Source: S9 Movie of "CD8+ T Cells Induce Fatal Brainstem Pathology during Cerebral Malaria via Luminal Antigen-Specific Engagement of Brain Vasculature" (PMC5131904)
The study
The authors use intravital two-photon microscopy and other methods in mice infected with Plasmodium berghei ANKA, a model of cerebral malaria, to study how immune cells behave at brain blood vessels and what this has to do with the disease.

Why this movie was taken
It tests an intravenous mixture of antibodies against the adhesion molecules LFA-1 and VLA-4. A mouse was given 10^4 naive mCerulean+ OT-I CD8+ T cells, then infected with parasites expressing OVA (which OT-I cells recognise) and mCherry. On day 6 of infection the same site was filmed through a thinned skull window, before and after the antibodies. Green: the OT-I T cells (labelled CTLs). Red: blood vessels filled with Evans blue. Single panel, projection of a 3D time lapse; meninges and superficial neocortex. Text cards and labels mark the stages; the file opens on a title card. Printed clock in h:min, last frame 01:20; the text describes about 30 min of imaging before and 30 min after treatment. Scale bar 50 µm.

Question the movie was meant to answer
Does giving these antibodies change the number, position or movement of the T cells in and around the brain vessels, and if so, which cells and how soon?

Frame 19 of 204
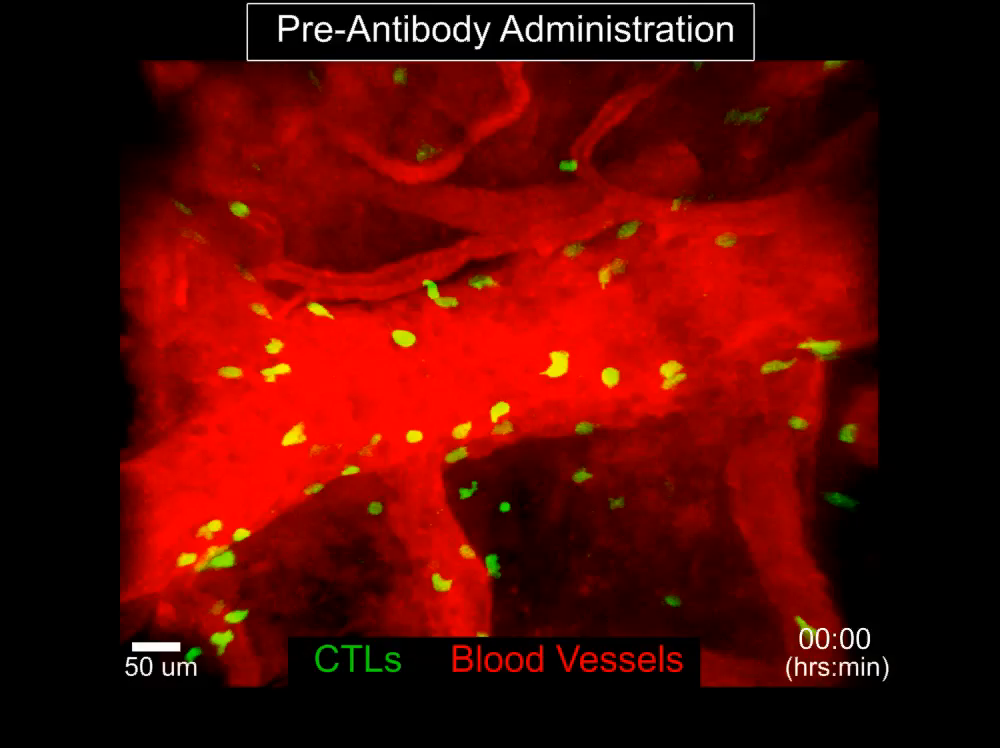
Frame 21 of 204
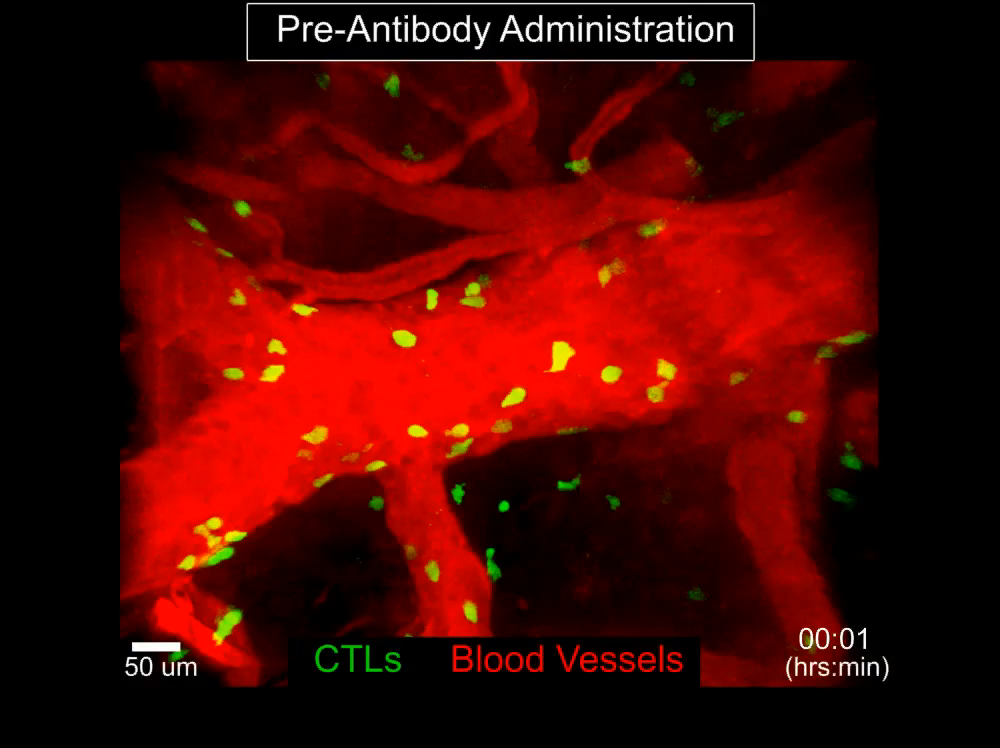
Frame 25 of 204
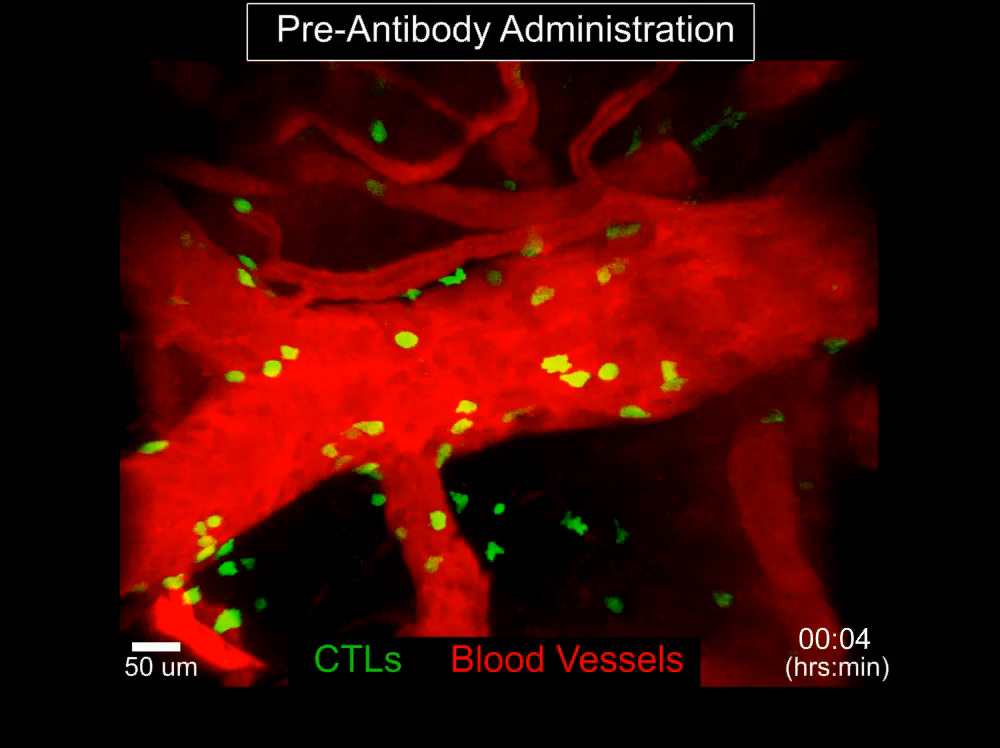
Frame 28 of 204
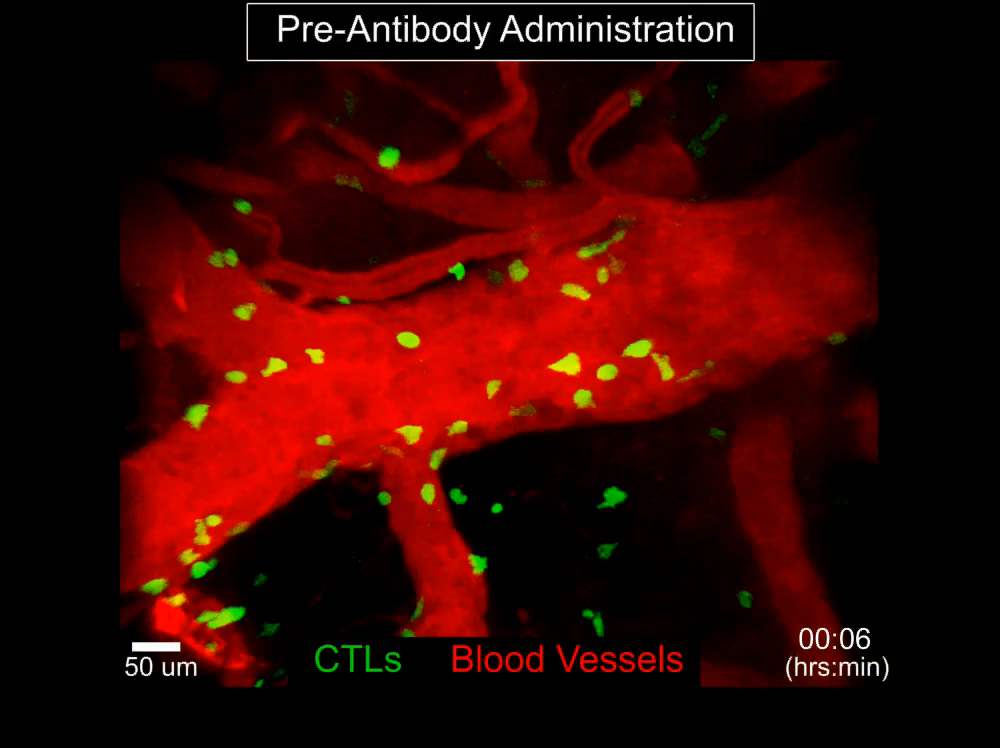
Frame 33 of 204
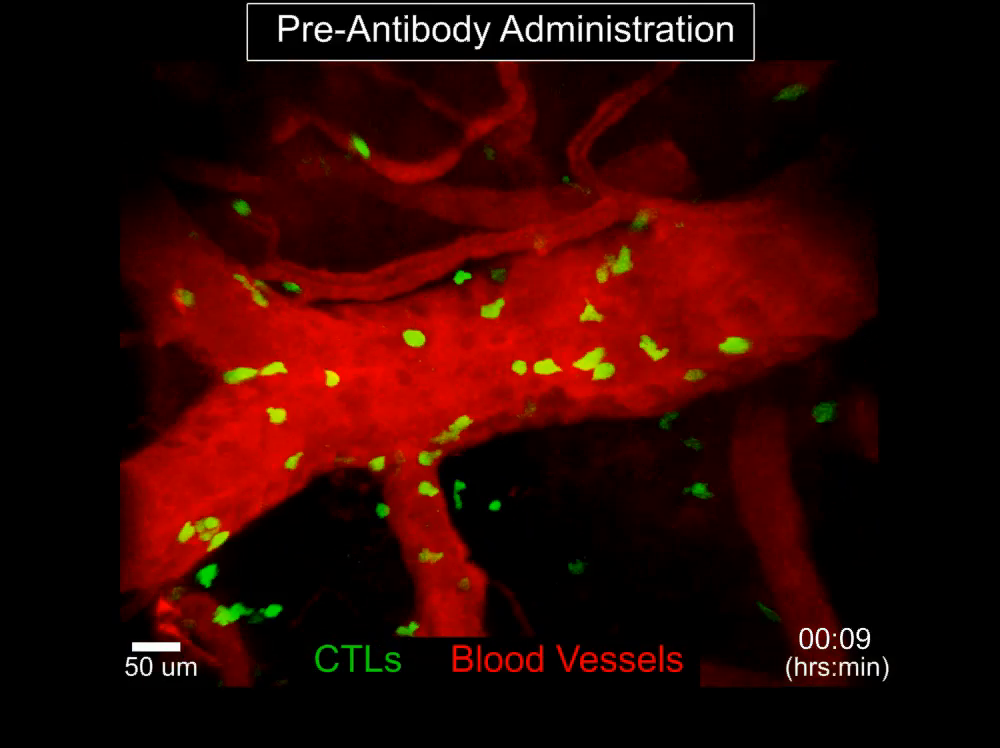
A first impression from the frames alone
Dye-excluding dark spots thin out and the ragged vein margin smooths after blockade. Frames: small dark patches mottle the plasma dye and the margin looks scalloped through baseline; from 00:50 the dye is more even and the edge smooth. Inference: many unlabelled leukocytes (monocytes, neutrophils, host T cells) also coated the wall and were released, so OT-I cells may be a minority of the adherent load. This would widen the treatment effect from CTLs to leukocyte load and flow. Changed depth or brightness could soften the texture.

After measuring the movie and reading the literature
Dark gaps in vein dye fade after antibodies
In one brain vein of one mouse, dark gaps in the blood dye became fewer after adhesion-blocking antibodies, which may mean that other, unlabelled white cells also let go, but the imaged depth changed over the same interval and this could explain much of it.

Evans blue fills plasma, so blood cells that exclude it appear as dark gaps. Only the transferred OT-I T cells are green here; host T cells, monocytes and neutrophils would show only as gaps. The first reader noticed that gaps fade from a broad vein after antibodies against LFA-1 and VLA-4.

Three deciding tests could not be run: a leukocyte label, matched raw planes, and an isotype movie. The evidence is one vein in one mouse.

The fading itself is visible. With green cells masked and saturated frames left out, dark spots fall from a median 10.1 to 1.95 per 10^4 px, without overlap between 24 pre and 31 post frames. The size of the fall depends on the method. A fixed mask gives 10.1 to 6.2, with bright spots falling more than dark ones and the first post third still near baseline at the strictest threshold. That mask probably catches the arteriole gap. A second texture measure falls 31%. Margin smoothing is slight, and reverses at the lowest threshold on the lower right.

Are the gaps cells? Many are cell-sized and lie beside OT-I cells that look alike in red. But dark spots are no commoner than bright ones at baseline, and they persist equally before and after, better than OT-I cells do. Some are therefore fixed structure, and the counts cannot show that OT-I cells are a minority.

Could imaging explain it? Brightness is matched (200 and 201), but the stack moved: the right end of the vein leaves the volume during baseline and returns abruptly (red 6 to 91), and the arteriole merges with the vein. Two imperfect controls argue against depth alone. Remaining OT-I cells still give red dips in 77% of 64 cell-frames, compared with 88% of 278 before, although the dips are shallower. A side branch loses texture while a dim deep vessel does not.

I put release of unlabelled leukocytes at about 50% as the main cause and stack repositioning at about 40%. Cause, identity and flow remain untested. None of five other movies repeats the test; unlabelled gaps are visible in two at day 6.

The paper counts OT-I cells only (Fig 7; S5 Fig). The idea is known: another group counted 34% and 80% fewer negatively stained leukocytes in Evans blue after one or two anti-LFA-1 doses. What would be new is the acute, same-vein change under combined blockade, and that needs the raw planes and isotype movies.

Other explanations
1) Changed depth or tilt of the projected stack, about 40% as the main cause. For: right-end red drifts 77 to 6 in baseline and jumps from 6 to 91 between frames 64 and 66; the arteriole merges with the vein margin after treatment; bright and dark mottle both fall; remaining OT-I cells are dimmer and show shallower dips. Against: most remaining OT-I cells still give dips; the deep right vessel is unchanged, though dim and possibly noise-limited. The isotype group in Fig 7C keeps its OT-I cells but does not test gaps.
2) Brightness, saturation or blur, about 5%. Against: mid-vein red 200 and 201; no lasting saturation in frames used; fine specks stay sharp.
3) Red-cell or flow mottle evening out, about 5%, possibly additive. Flow was not measurable. The spot persistence argues against fast-moving mottle only.
4) Masked OT-I halos or compression residue: reduced by the 7-px margin, but compression may create some of the red dip under green cells, which weakens the OT-I control.

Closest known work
Nearest: PMC3486917 (opened). P. berghei ANKA in CBA mice, Evans blue intravital microscopy; negatively stained luminal leukocytes fell 34% after one and 80% after two anti-LFA-1 doses. Same: disease model, dye-exclusion readout, unlabelled leukocytes, LFA-1 blockade. Differs: separate groups imaged days after dosing, anti-LFA-1 alone. Left as new, if real: an acute change in the same vein under combined LFA-1/VLA-4 blockade.
PMC4222339 (opened): review proposing that leukocyte adhesion narrows venules and impairs venous outflow.
PMC4102563 (opened by search terms): integrin terms matched only references; abstract reports Ly6Chi monocyte accumulation.
PMC8341626 (not opened, abstract only): negative-contrast intravital microscopy.
PMC5131904: source, OT-I counts only.

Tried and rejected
First edge measure rejected: column tracing entered side branches (roughness up to 35 px) and the script crashed; replaced in a check. A tracking run gave no output and was repeated. Fixed-mask decline within the post period (8.7 to 3.5 dark per 10^4 px) is not used as evidence of continuing release because the arteriole merges with the vein over that time. Spot persistence was dropped as evidence for cells because it is equal before and after. The OT-I-minority claim was dropped because the detector also counts mottle. No claim about flow.

